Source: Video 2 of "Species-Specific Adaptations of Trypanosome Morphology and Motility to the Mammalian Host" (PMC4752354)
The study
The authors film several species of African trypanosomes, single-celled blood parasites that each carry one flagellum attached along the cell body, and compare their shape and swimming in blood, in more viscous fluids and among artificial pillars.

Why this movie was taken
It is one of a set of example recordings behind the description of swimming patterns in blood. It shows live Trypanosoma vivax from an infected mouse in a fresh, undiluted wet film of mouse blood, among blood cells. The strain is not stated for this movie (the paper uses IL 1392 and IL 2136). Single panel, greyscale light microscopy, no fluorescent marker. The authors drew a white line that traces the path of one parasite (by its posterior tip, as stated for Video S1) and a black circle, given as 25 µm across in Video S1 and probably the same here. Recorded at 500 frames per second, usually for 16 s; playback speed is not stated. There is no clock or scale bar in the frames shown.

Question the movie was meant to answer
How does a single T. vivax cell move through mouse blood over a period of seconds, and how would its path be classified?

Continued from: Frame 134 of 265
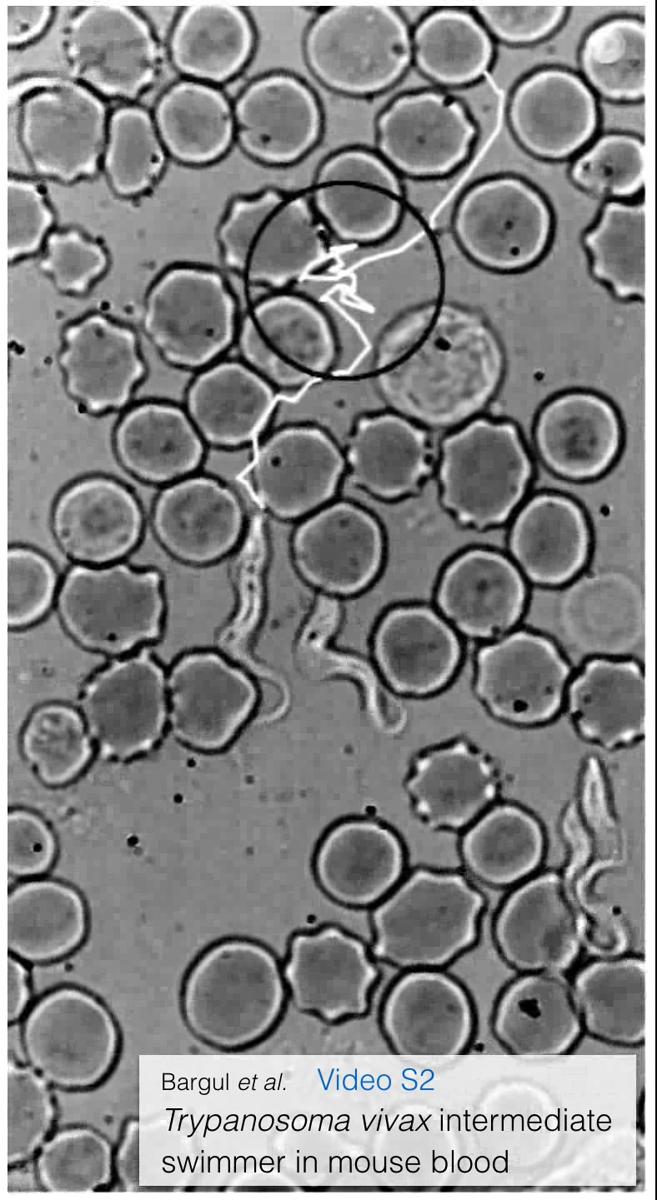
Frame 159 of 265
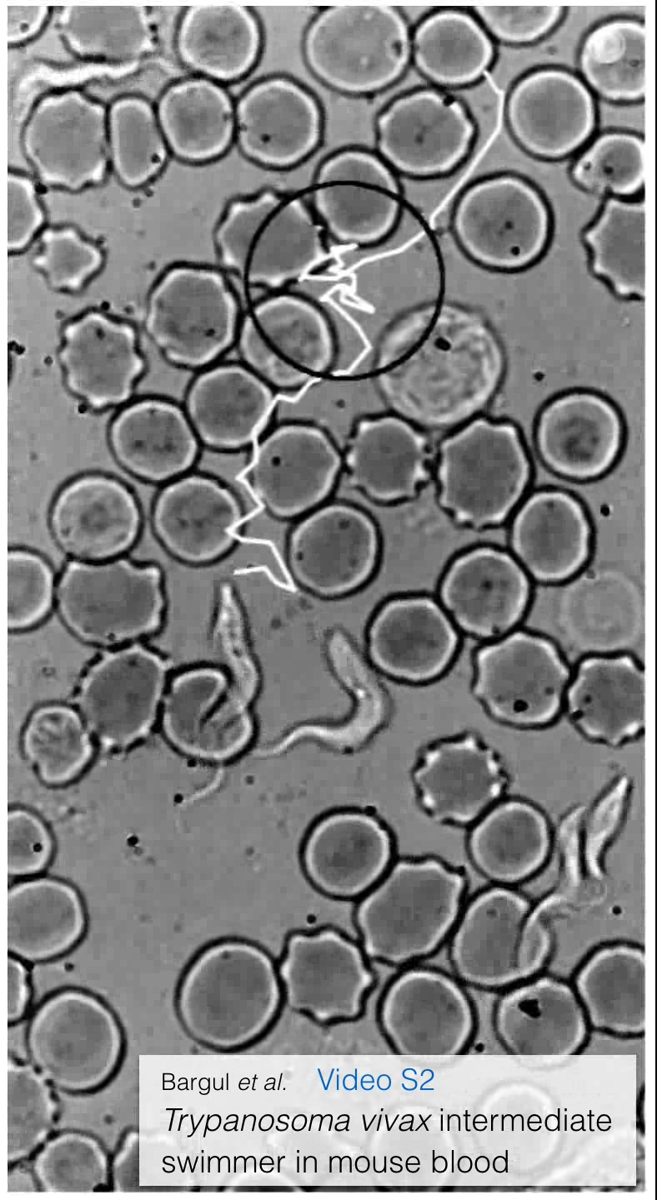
The tracked parasite is still making forward progress, now by crossing above or below the red cell in its path. Its anterior first shows as a curved line through that cell, then emerges into open plasma beyond, while the beating body folds the cell around a deep cleft. The posterior swings to one flank, across to the other and partway back, yet ends nearly one red-cell diameter further on. This zigzag in the path is therefore mostly body bending superimposed on travel, unlike the stalled, backtracking stretch in the circle.

The central parasite reaches out to a crenated red cell, curls into a tight loop, then uncoils with its thin end pointing the other way. It turns sharply but travels little, perhaps because open plasma offers little to push on; *T. brucei* without obstacles reverses its beat at random and tumbles (PMC3499580).

The paired profiles splay again, with two separate tips and slender parts draped over a red cell. The second tip still rests against the first body's flank, so this does not separate late division from entanglement. Another parasite threads in between red cells behind the tracked one.

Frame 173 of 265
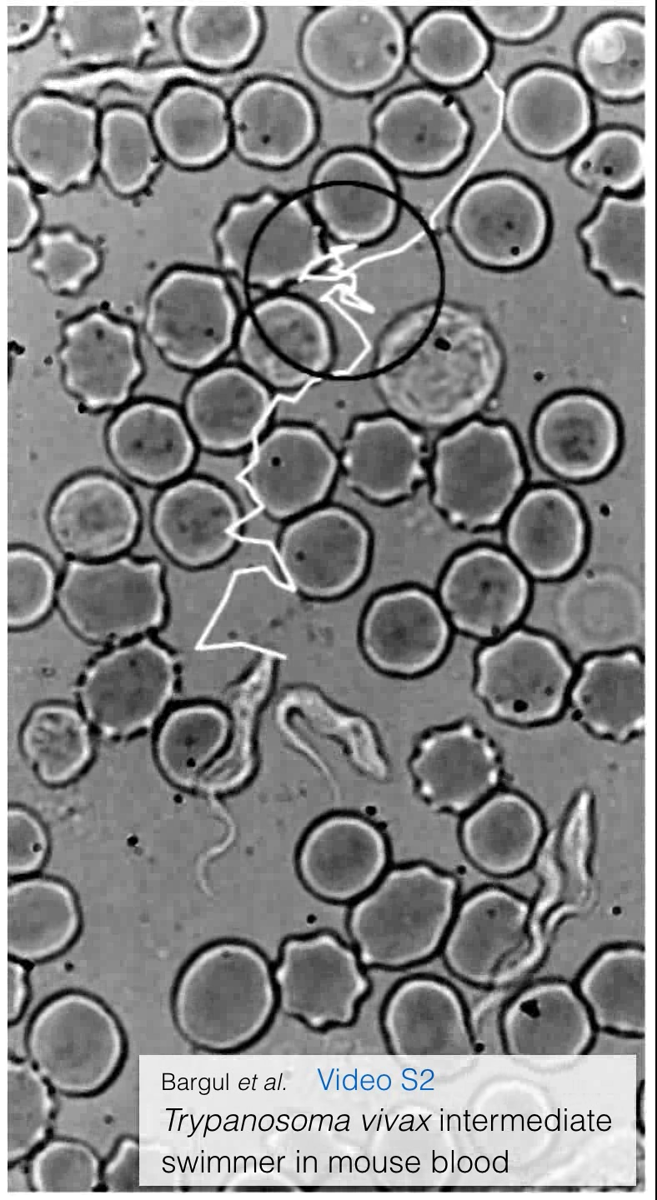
The tracked parasite is now sliding along the red cell it had folded, and it keeps the same overall heading. Its thin anterior reaches almost one red-cell diameter further into open plasma, with a wavy bend near the tip. The posterior follows by a similar distance, going forward and to one flank, then swinging across to the other. That broad zigzag is probably the beat bending a less confined rear end, since the cell does not retreat. The red cell's narrow cleft widens into an open cup along the parasite's flank, so it stays strongly bent while the body lies in it.

The central parasite passes from an arc through an S into a hairpin, its thin end briefly meeting the red cell the tracked parasite is crossing. Its broad end swings right round while its thin end turns away, so it reverses orientation with little travel.

The paired profiles keep the second tip close against the first body while their slender parts push into a gap between red cells, denting one. Late division and entanglement both remain possible. The parasite behind the tracked one straightens and slides along a channel between red cells.

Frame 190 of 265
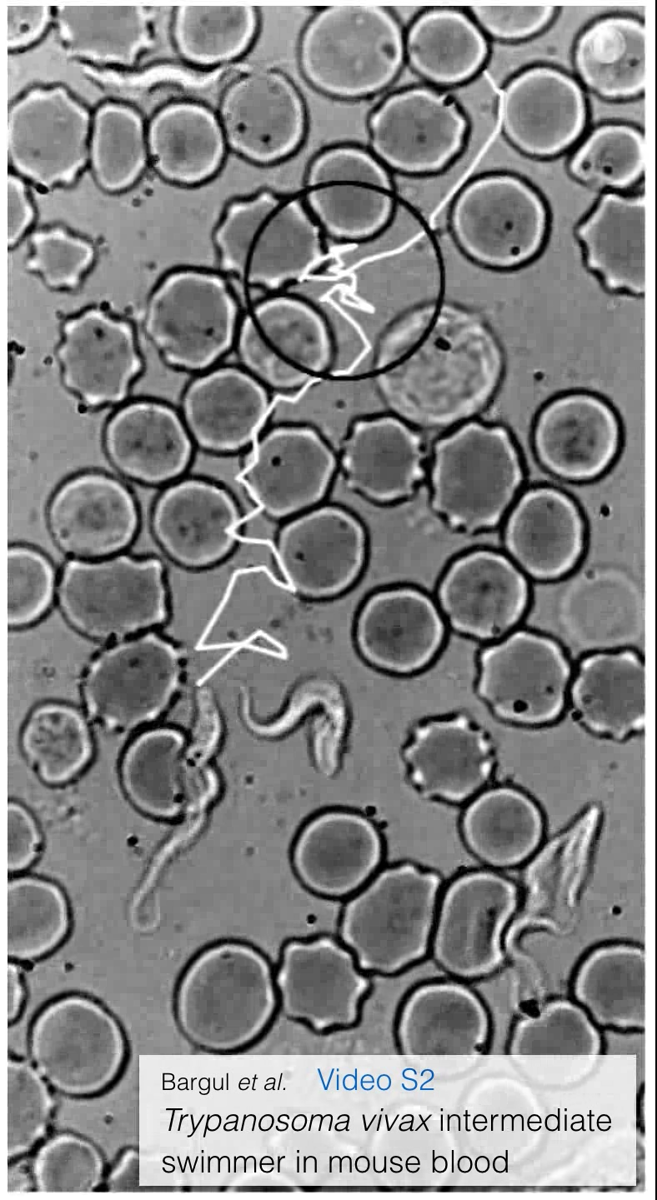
The tracked parasite keeps its heading but spends most of this interval reshaping its front end, so its advance slows. Its thin anterior swings across the open plasma and folds back against the red cell beside it, then pushes out again as a narrow loop, reaching only slightly further than before. While the front folds, the posterior takes a small step back, drawing a little loop in the path. It then swings sideways, ending about four-fifths of a red-cell diameter across but only a third of one further on. The flanking red cell, already cupped around the body, is pressed into a crescent, so renewed body bending is probably loading it again.

The central parasite opens its hairpin and briefly bridges between the tracked cell's posterior and a crenated red cell. It then bends and draws back, again without net travel or lasting attachment.

The paired profiles keep their pointed end while their bodies spread, and two slender ends seem to diverge beside a red cell flattened into an oval. That argues against a single twisting cell; late division and close entanglement both remain possible.

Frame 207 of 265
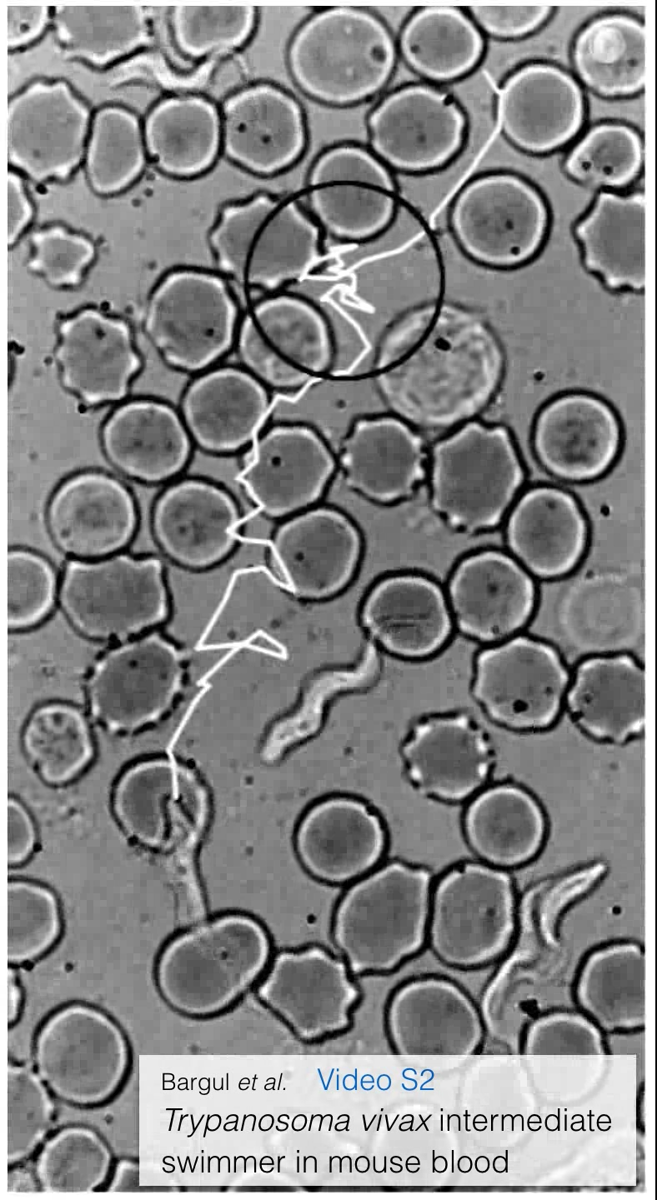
The tracked parasite turns front-end reshaping back into real travel. Its folded anterior first straightens across the open plasma to reach the next red cell while the posterior barely moves. The posterior then advances quickly, by a little over one red-cell diameter and with much less zigzag than before. This tip-leads, body-follows sequence again fits tip-to-base propulsion, though the waves themselves are unresolved. The anterior crosses above or below the red cell ahead, showing through as faint lines as that cell is squeezed into a tilted oval; its crenated neighbour is also pushed out of shape. The posterior now overlaps the former crescent cell, which has rounded out, so even that strong indentation was elastic.

The central parasite swings its thin end away from the tracked cell, passes through a C shape, then straightens into a wave and slides that end over or under another red cell. It has a new heading but little net travel so far.

The paired profiles release the red cell they had flattened, without resolving division versus entanglement.

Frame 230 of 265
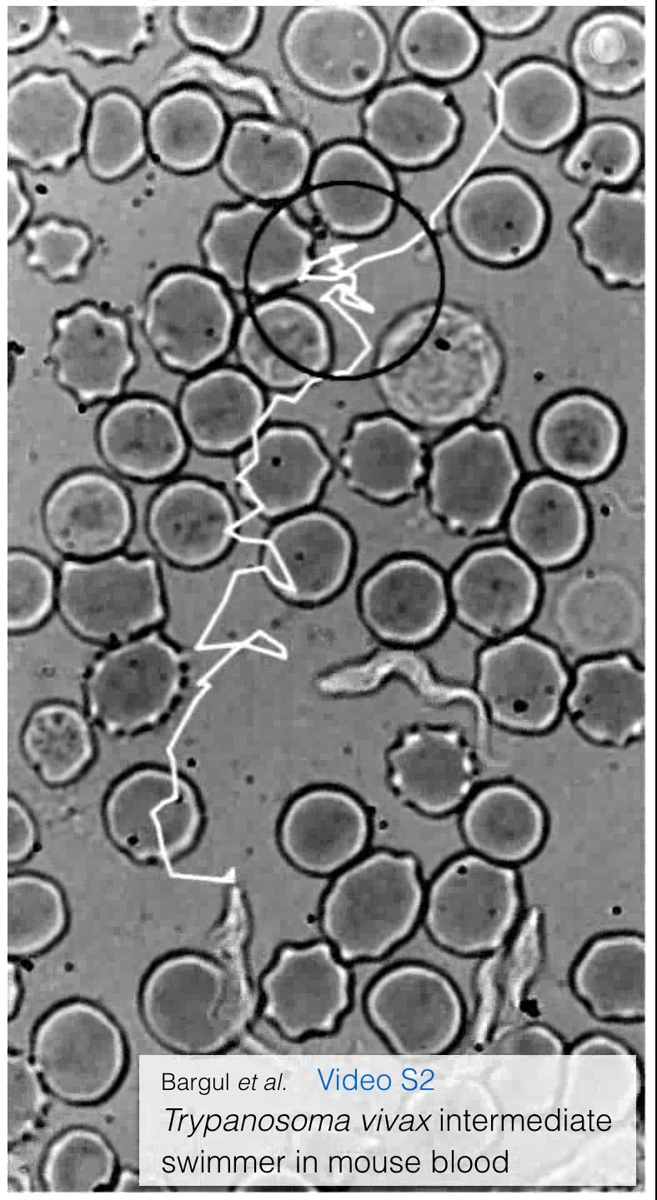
The tracked parasite keeps travelling by bending around the red cell ahead instead of crossing over its middle. Its anterior, first visible through that cell, shifts to the far flank and feeds into the channel beside the crenated neighbour. The body then straightens out of an S and pulls the posterior clear of the red cell it had overlapped. The posterior moves forward, swings sideways, then almost stops with a tiny backward flick, netting about one red-cell diameter forward. The sharp corner in the path is thus probably mostly rear-end swing as the body lines up with the channel. The squeezed cell loses its tilted oval shape but stays notched along the flank where the body still overlaps it, so its recovery is only partial while the load remains.

The central parasite drags its thin end off one red cell, loops it, sweeps it across the crenated cell, which flattens briefly, then extends it between two other cells. Its broad end follows by about one red-cell diameter, which includes some sideways swing but is perhaps beginning real travel.

The paired profiles close up side by side, leaving division versus entanglement open.

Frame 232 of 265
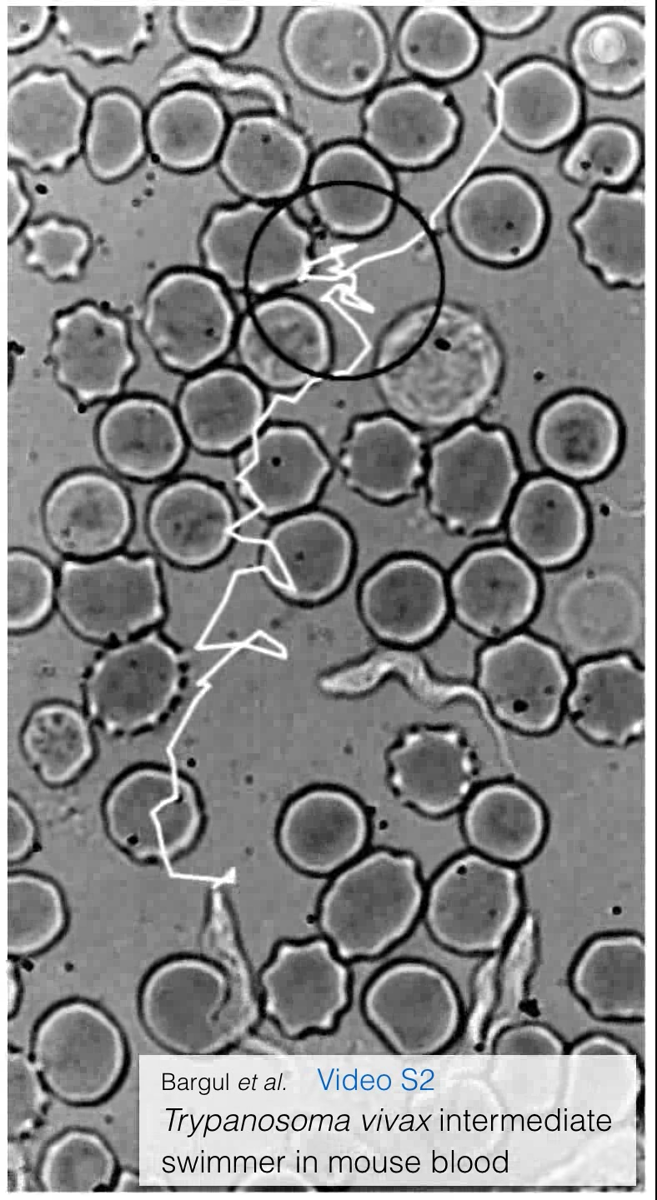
The tracked parasite is caught within a beat: its body keeps bending, but the rear end has not yet turned that bending into travel. Its posterior swings toward the red cell on its flank by about a fifth of a red-cell diameter, mostly in the first half of this very short interval, with almost no forward gain. The tapering body leans over and curves along that cell's margin. This supports the earlier view that small corners in the path include rear-end swing, since the authors follow the posterior tip. The anterior lies largely behind the caption, so I can't say whether it is advancing.

The central parasite unbends its thin end from a sharp hook into a smooth arc reaching the smooth red cell ahead, while its broad end hardly moves. That is probably a bend passing along or relaxing in the flagellum, though its direction is unresolved, and the real travel I suggested last time is not yet confirmed. The paired profiles barely change.

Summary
Each *T. vivax* cell swims by beating one attached flagellum, which also bends its body. The slender anterior leads, fitting tip-to-base propulsion, though single waves were not resolved. With no clock and unknown playback speed, I give frame numbers.

After an opening held image (1–12), the tracked parasite swam forward between a probable leukocyte and red cells (to frame 30), then wedged into the cluster (42). It stalled, probed and backed up (56), advanced briefly (74), and folded its anterior into a hairpin (by 92). It escaped by another route (105) and kept one general heading until motion ends at 232; the remaining frames are a held image. Slower spells of front-end bending (190) alternated with quick advances (207). It slid along channels and passed above or below red cells, which dented and mostly rounded out again once it had passed. Net travel was about ten red-cell diameters. The central parasite beat throughout but mainly reoriented, ending about one and a half red-cell diameters from its start.

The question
The movie answers clearly for this one cell's path, and partly for *T. vivax* in general. The cell alternates directed forward swimming with local turning and backtracking, so "intermediate" fits. The initial run shows in frames 13–42, the tangled, circled stretch in 42–105, and the escape and sustained travel in 105–232. During the tangle the posterior's net shift was only about 1.3 red-cell diameters, less than a body length. That meets the distance part of the tumbling definition given for Video S1; the two-second part cannot be checked without a clock. Much of the later zigzag is probably rear-end swing, because the line follows the posterior tip. Speed in seconds is not recoverable here. The circle spans about 2.2 red cells, against nearly four in Video S1, where 25 µm gives a normal mouse red-cell width. Here it is therefore probably about 14 µm. One cell cannot show how common this class is, and wave direction during the reversal is unresolved.

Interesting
1. A red cell deeply cleft by the tracked parasite rounded out again (frames 159–207). A study of *T. brucei* reported that red cells were displaced but not deformed, and put flagellar force at no more than 100 pN, probably below 10 pN (PMC3499580). Either *T. vivax* pushes harder, or a thin film and confinement make bending easier. I am confident of the deformation and recovery, but not of the forces. Calibrating red-cell stiffness with optical tweezers, then measuring indentation at full frame rate, would test this.

2. The central parasite beat vigorously but gained little ground, even in open plasma (frames 13–232). Its surroundings, flagellar wave direction or cell-cycle stage could explain this. I am confident of the difference, not its cause. Following many cells for longer, with wave direction and local crowding scored, would separate these.

3. Two paired parasite profiles stayed together, one with a pointed end and the other with its tip set back against the first one's flank (clearest in 110–166). This arrangement fits late division as described in bloodstream *T. brucei* (PMC4159584), but two entangled cells are not excluded. Longer imaging through separation, with DNA and flagellar labels to count nuclei, kinetoplasts and flagella, would decide.

